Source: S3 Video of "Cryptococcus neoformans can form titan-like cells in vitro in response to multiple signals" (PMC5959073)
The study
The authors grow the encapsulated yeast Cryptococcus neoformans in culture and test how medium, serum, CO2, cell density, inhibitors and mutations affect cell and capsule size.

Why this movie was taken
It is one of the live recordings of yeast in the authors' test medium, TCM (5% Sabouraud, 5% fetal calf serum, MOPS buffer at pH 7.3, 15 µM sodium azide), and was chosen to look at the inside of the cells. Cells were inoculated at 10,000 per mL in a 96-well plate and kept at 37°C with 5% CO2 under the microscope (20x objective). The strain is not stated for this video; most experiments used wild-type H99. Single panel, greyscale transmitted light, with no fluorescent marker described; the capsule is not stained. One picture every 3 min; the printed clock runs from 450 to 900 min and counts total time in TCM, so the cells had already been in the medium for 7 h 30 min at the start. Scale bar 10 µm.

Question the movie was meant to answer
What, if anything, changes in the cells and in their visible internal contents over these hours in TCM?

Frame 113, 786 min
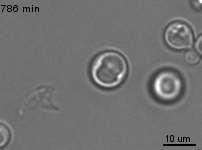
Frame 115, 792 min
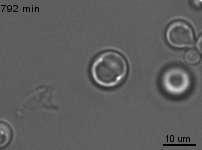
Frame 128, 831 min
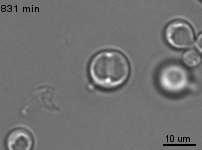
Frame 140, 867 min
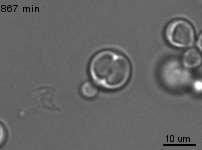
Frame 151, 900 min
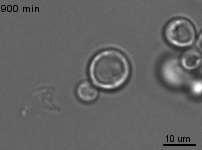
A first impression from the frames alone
The vacuole partition turns toward the bud side of the cell, then is lost when the bud is about 5 µm wide. Seen: at 810 min the partition lies well away from the future bud direction. By 822 min, as the bud first appears, it has swung upright. By 846-873 min it tilts so that one bright end spot lies on the bud side of the cell, though not exactly at the neck. The bud keeps its place, so the contents turn inside the cell. The partition and both spots are gone by about 882 min. Inference: polarity cues or cytoskeleton serving the bud may pull on the vacuole pair, or on a nucleus wedged in the cytoplasm at its waist. Established: in Cryptococcus the nucleus moves into the bud around mitosis, so losing the wedge when the bud is large could partly reflect nuclear movement. A link between vacuole orientation and bud direction in a titan-sized cell is not explained by the background.

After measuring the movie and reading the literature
Giant yeast's vacuole divide turns as bud emerges
In one enlarging Cryptococcus cell, the line between two large vacuole-like compartments swung about 90 degrees inside the cell, starting within minutes of a bud appearing, stopped 20-35 degrees short of pointing at the bud, and vanished about an hour later when the compartments seemed to merge.

Whether budding caused this turn cannot be tested here: it was seen in 1 of 6 bud emergences, with no marker or inhibitor, and turning of similar apparent size occurs in other cells at other times. What is solid is the event itself.

An enlarging Cryptococcus cell in titan-inducing medium carries two large vacuole-like compartments separated by a bright line ending in two bright spots at the rim. Tracking the spots gives an angle that does not depend on outlining the cell. The axis lay at 146-155° at 798-807 min, swung to 78° by 834 min and 62° by 849 min, and stayed at 62-79° until 873 min. The bud first rises above background at 813 min and stays at 222-224° to 834 min; before then the same test finds nothing there (by eye). So 67° of the turn occurred against a fixed bud: the contents turned and the cell did not roll. Onset lies within one or two 3-minute frames of the first detectable bud. The turn stops 20-35° short of the bud axis, so 'toward the bud side' is right and 'aligned' would be wrong. At 876-882 min the line breaks up and one smooth compartment remains. Fusion is the simplest account, and the paper reports fission followed by fusion in this video; a tilt cannot be wholly excluded.

For a link to budding: in this cell the turn (72° in 27 min by whole-interior matching) exceeds anything before the bud (at most 42°). In S2 one notch faces its bud, and another cell's thick cytoplasm moves to the bud side at mid-bud. Against: of the other five bud emergences, two have the notch or pocket on the bud side and three do not. An arbitrary axis would end this close about 39% of the time. The neighbour shows 69° in 27 min long after its bud emerged, and S2 cells give 57-117° at assorted times, although those matches are poor. I put coupling at about 40% and coincidence at about 50%.

Bud-timed organelle movement is established: in baker's yeast, myosin carries vacuoles into small buds; in C. neoformans the nucleus moves into the bud before dividing. The baker's yeast vacuole-myosin linker has no homolog found in C. neoformans. No nucleus is visible here, and in fixed titan-like cells it sits at the rim. Figs 1, 2, 4, 5, 6 and S1 do not plot this movement. I found no report of vacuole orientation relative to the bud in titan cells in a small search. What is left as new is one well-measured example.

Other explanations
- Coincidental turning or reshaping of a mobile vacuole: about 50%. For: one cell; one spot drifted about 40° over f97-112 without a bud; 69° in the neighbour well after its bud emerged and 63° in an S2 cell before its bud, the latter at low correlation. Against: tight onset, and the largest turn within this cell.
- Whole-cell rolling: excluded after f122 because the bud stays at 222-224° during 67° of turn; possible only for the first step. About 3% as full cause.
- Out-of-plane tilt: may contribute (broad partition at f125-128) but cannot explain end spots moving smoothly round the rim; about 15% for the loss, as there is no z-stack.
- Nuclear migration into the bud removing the wedge: about 30% as a contributor to the loss. For: Cryptococcus nuclei move wholly into the bud before dividing. Against: no nucleus visible here, and stained titan-like cells show it at the rim.
- Focus, compression or registration artefact: under 3%.

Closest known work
Nearest for the loss: PMC5959073 (source, opened by passages): same movie, fission then re-fusion; nothing on orientation or bud timing.
Nearest for the turn: PMC8627559 (opened by passages): S. cerevisiae vacuoles enter small buds 10-20 min after bud emergence via Myo2 on actin; Myo2 also moves the nucleus early to near the neck; nuclei enter large buds at about 40 min. Same: bud-timed organelle movement. Differs: species, normal size, no turning two-lobed vacuole.
- PMC11142667 (opened by passages): C. neoformans nucleus moves wholly into the daughter before dividing; no vacuole or titan cell.
- PMC12734321 (opened by passages): C. neoformans Vac8 is needed for vacuole fusion and titan formation; no Vac17 homolog found; no orientation.
- PMC5959062 (opened by passages): in vitro titan cells with a large vacuole, enlarging then budding; no orientation.
- PMC6392335 (abstract only): nucleus moves to the bud as mitosis starts.
Left as new: one measured example of a two-lobed vacuole turning inside a titan-sized C. neoformans cell at bud emergence.

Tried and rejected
- Chord-brightness partition angle: noisy when the line is faint; replaced by spot-to-spot angle.
- Debris phase correlation for drift: 10-20 px jumps are mis-registrations.
- Spot tracker after f143: locks onto rim brightness; before f112 it mixes several spots.
- S2 giant-cell rim map: circle fit drifted; judged by eye.
- Whole-interior rotation in S2 cells: correlation about 0.53, so large values there are weak evidence either way.
- Causal link as the favoured reading: put at 50% at first, lowered after a check.
- S1: interior not resolved. Macrophage movies not opened: not budding titan interiors.

